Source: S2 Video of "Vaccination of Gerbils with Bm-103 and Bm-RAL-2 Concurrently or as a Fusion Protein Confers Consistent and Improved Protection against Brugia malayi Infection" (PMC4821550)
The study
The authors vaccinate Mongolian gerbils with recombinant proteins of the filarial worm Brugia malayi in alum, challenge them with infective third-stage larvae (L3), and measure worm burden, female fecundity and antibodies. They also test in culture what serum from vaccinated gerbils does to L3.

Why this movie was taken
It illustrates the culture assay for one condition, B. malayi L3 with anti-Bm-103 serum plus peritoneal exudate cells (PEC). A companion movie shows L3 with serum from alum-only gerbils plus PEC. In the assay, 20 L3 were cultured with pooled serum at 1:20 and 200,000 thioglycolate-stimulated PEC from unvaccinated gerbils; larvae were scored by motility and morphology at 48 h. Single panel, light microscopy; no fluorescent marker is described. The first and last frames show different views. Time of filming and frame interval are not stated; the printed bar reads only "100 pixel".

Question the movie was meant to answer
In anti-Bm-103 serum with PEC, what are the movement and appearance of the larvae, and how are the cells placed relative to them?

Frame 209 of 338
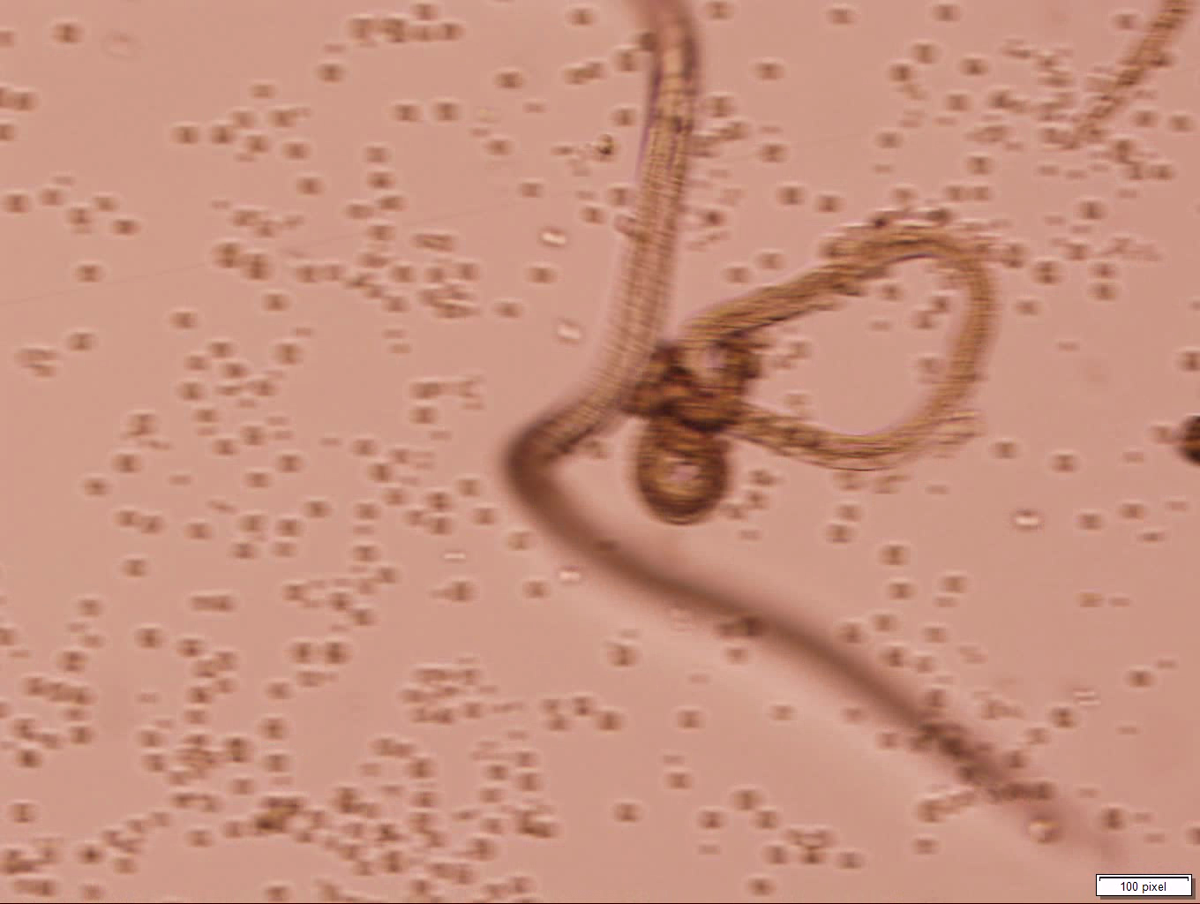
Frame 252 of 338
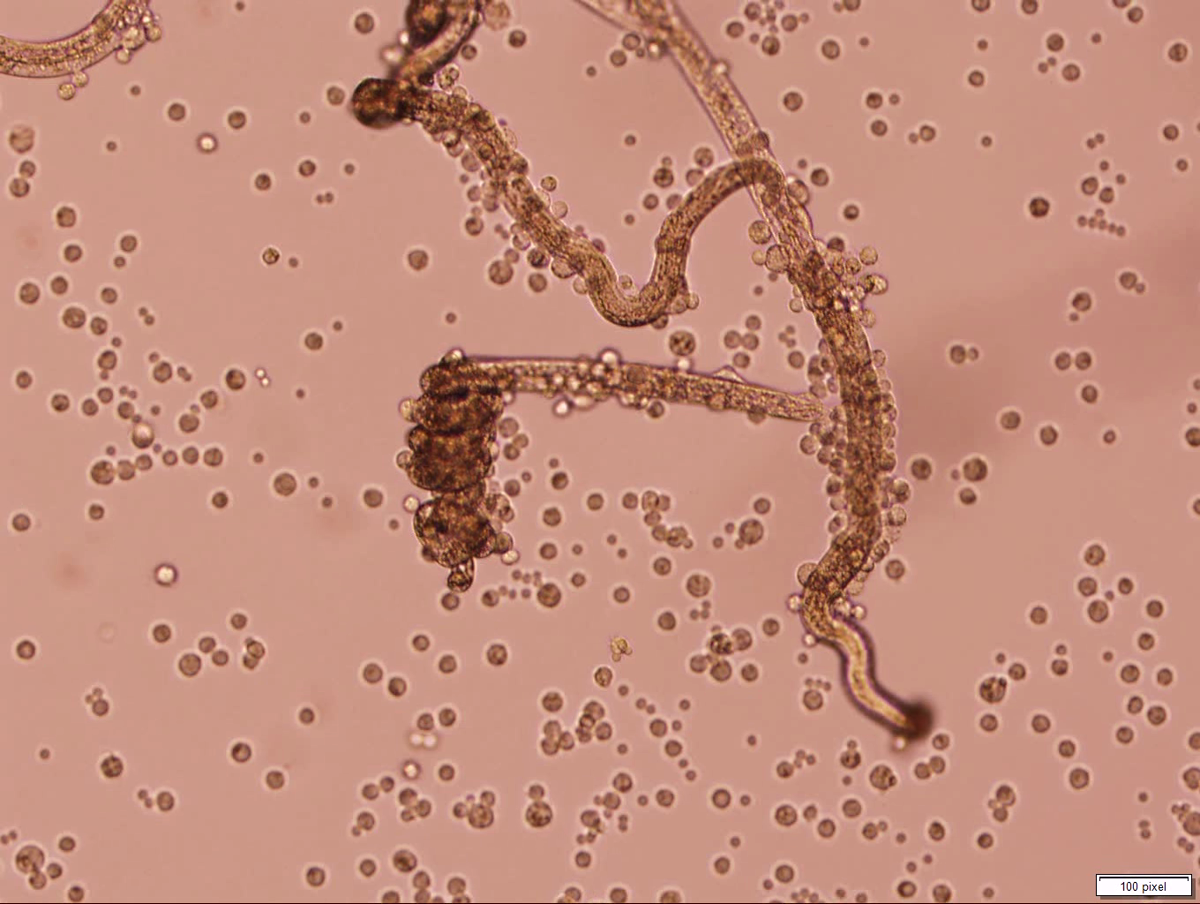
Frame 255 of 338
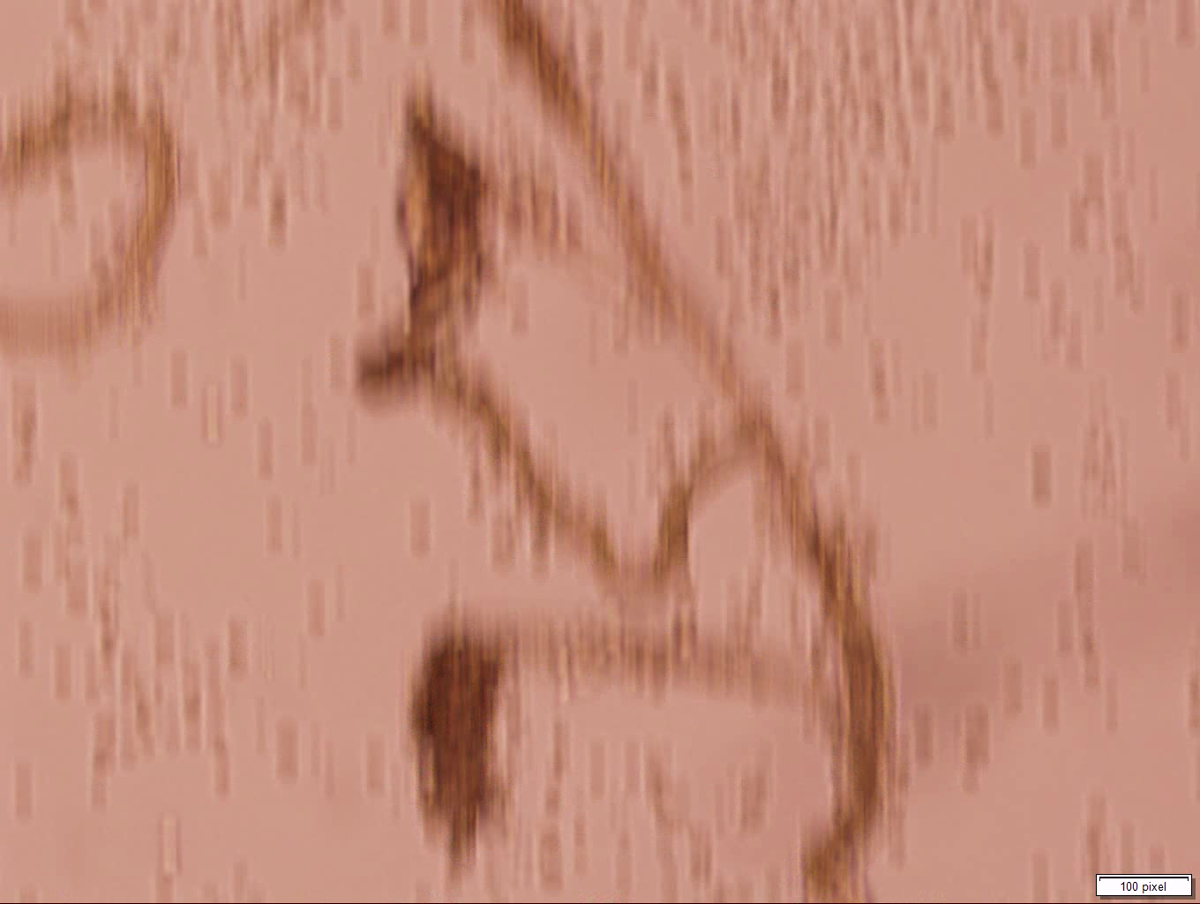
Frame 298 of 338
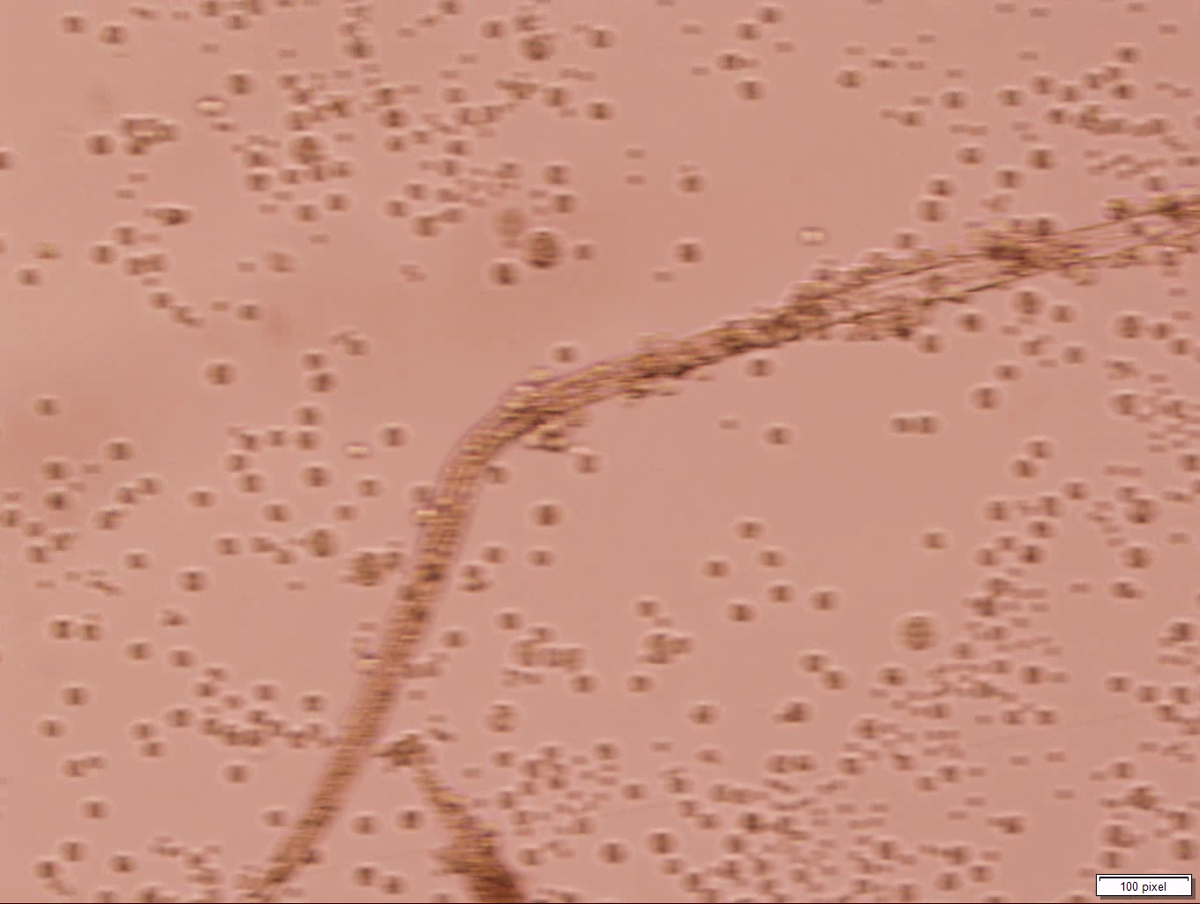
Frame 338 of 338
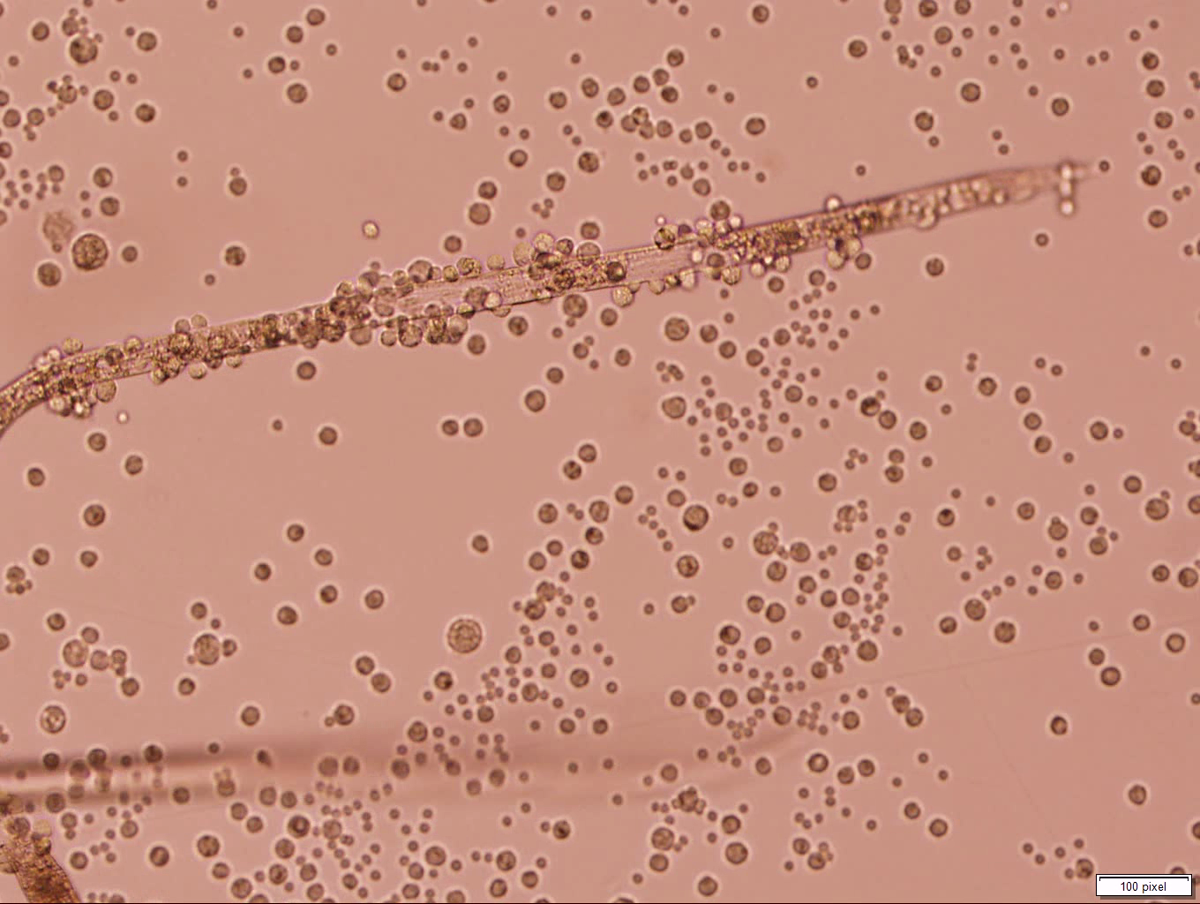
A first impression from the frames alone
Clear lengths between granular plugs inside an intact tube that still holds PEC. Seen: granular material forms separate plugs with clear stretches between two fine, continuous edges, and round PEC line both the clear and the filled stretches. When pushed near frame 330 the larva pivots like a stiff rod and the cells ride along. Inference: tissue has degenerated or retracted while the cuticle persists. Cells holding on over apparently empty lengths would mean that adhesion depends on the cuticle surface rather than on living tissue beneath it. A loosened moulting cuticle, or an empty sheath beside a body, could look similar.

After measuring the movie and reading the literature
Immune cells cling to partly emptied dead larva
In one motionless filarial larva, clumps of granular debris alternate with nearly clear stretches inside one continuous tube, and immune cells stay attached along the clear stretches when the tube is shifted.

What cannot be tested comes first: one focal plane without dye, stain or electron microscopy cannot show that tissue is absent or that cells lie outside, and the moment of attachment was not filmed.

What is seen concerns one larva. It is motionless and coated with peritoneal cells. Between its bend and pointed end, granular clumps are separated by two main lengths nearly as pale as the medium. Straightened, clumps and pale lengths share the same two thin walls. Mean green is 136-147 in six clear windows, 101-114 in three clumps and about 153 in medium. The first reader's observation is right.

Are the pale lengths empty? They are not blank; faint lines and specks remain. A swimming larva is as smooth in places, and 3 of its 16 windows are as pale. Its ordered lengthwise lining is mostly stronger. A cuticle whose contents have largely broken down or drawn away fits best, at about 70%. Surviving thin body wall is the main rival. Moulting is less likely, because the assay was read at 48 h and the third moult comes days later, though filming time is not given.

At frame 330 a living larva sweeps past and the tube moves. It turns nearly five degrees, bending slightly and not folding at the pale lengths, which are still visible afterwards. In 4 of 4 strips beside the pale lengths the cells keep their place on the tube; 12 of 12 strips of loose cells do not match best at that position, and 49 of 60 loose-cell patches stayed within 2 px. So cells are attached along the pale lengths. Cover there is no lower than over most filled parts, but one larva cannot show a preference.

That adhesion depends on the cuticle is not shown: cells may have bound before tissue was lost, or to leaked material. Nor is the general point new. Jird peritoneal cells attach to heat-killed B. malayi L3 more often than to live ones, 16.7% against 5.56%. The source paper defines death by immotility with granulated, disrupted tissue and cites this video for adherent cells, with 31% killing in this serum and none with alum serum. What remains is the alternation of clumps and clear lengths under attached cells, which the passages read do not mention.

It did not repeat: none of about four other coated larvae has such gaps, though one has a paler end, and none was seen in the control movie, a weak negative. This is a modest example of a known kind of death.

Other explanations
1. Clear lengths are surviving translucent body wall and the plugs are the damaged segments (about 15%). For: a living larva can be as smooth and in 3 of 16 windows as pale. Against: weaker line order, stiff motionless tube.
2. Separated moulting cuticle or shed sheath with debris (about 8%). For: filming time not stated; the pointed end has a ragged sleeve-like outline. Against: scoring was at 48 h; the third moult in jirds is at 4-8 days or 8-10 days; no second contour inside the clear walls.
3. Plugs are wholly or partly PEC inside a breached cuticle (about 5%; may combine with the leading reading). Some round bodies overlie the lumen; depth cannot be told.
4. Overlap or focus artefact (under 2%): gaps persist before and after the push.
5. Cells merely resting beside the tube (under 2% for the margin rows): 4 of 4 strips travel with it, 12 of 12 loose-cell strips do not peak there.

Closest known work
Nearest: PMC7788973 (opened). Jird PEC with B. malayi and D. immitis L3; heat-killing raised attachment to B. malayi from 5.56% to 16.7% of larvae and lowered it on D. immitis from 99.6% to 71.9%; the authors discuss the cuticle. Same: jird PEC on dead B. malayi L3, so living tissue is already known not to be required. Differs: no vaccine serum, whole-larva scoring. Left as new: only the within-larva detail that cells sit along both nearly clear lengths of one larva.
PMC4821550 (source, opened): granulated dead larvae and adherent PEC; no gaps described.
PMC4544663 (opened): third-moult timing.
PMC12546713 (opened in part): immune IgG binds O. volvulus L3 in points along the whole worm; different species, no such cell imaging in passages read.
PMC8406770 (opened in part): neutrophils and eosinophils reduce S. ratti L3 motility; no emptied lengths in passages read.
PMC5863043 (opened in part): C. elegans death contraction and intestinal necrosis; loose relation only.

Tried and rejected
Low texture as a sign of emptiness: rejected, a swimming larva gives the same value. Brightness alone: not decisive, 3 of 16 live windows overlap. Patch matching across the push: weak at clear lengths, replaced by margin strips with 12 null strips; the single background strip in a check (r=0.50) was an inadequate null. Perfectly rigid rod: rejected, slight bending. Cells prefer clear lengths: dropped, n=1 and the middle plug has 0.62 on one margin. All other coated larvae uniformly granular: narrowed, one has a paler end. Searches for emptied larvae with adherent cells returned no direct match.

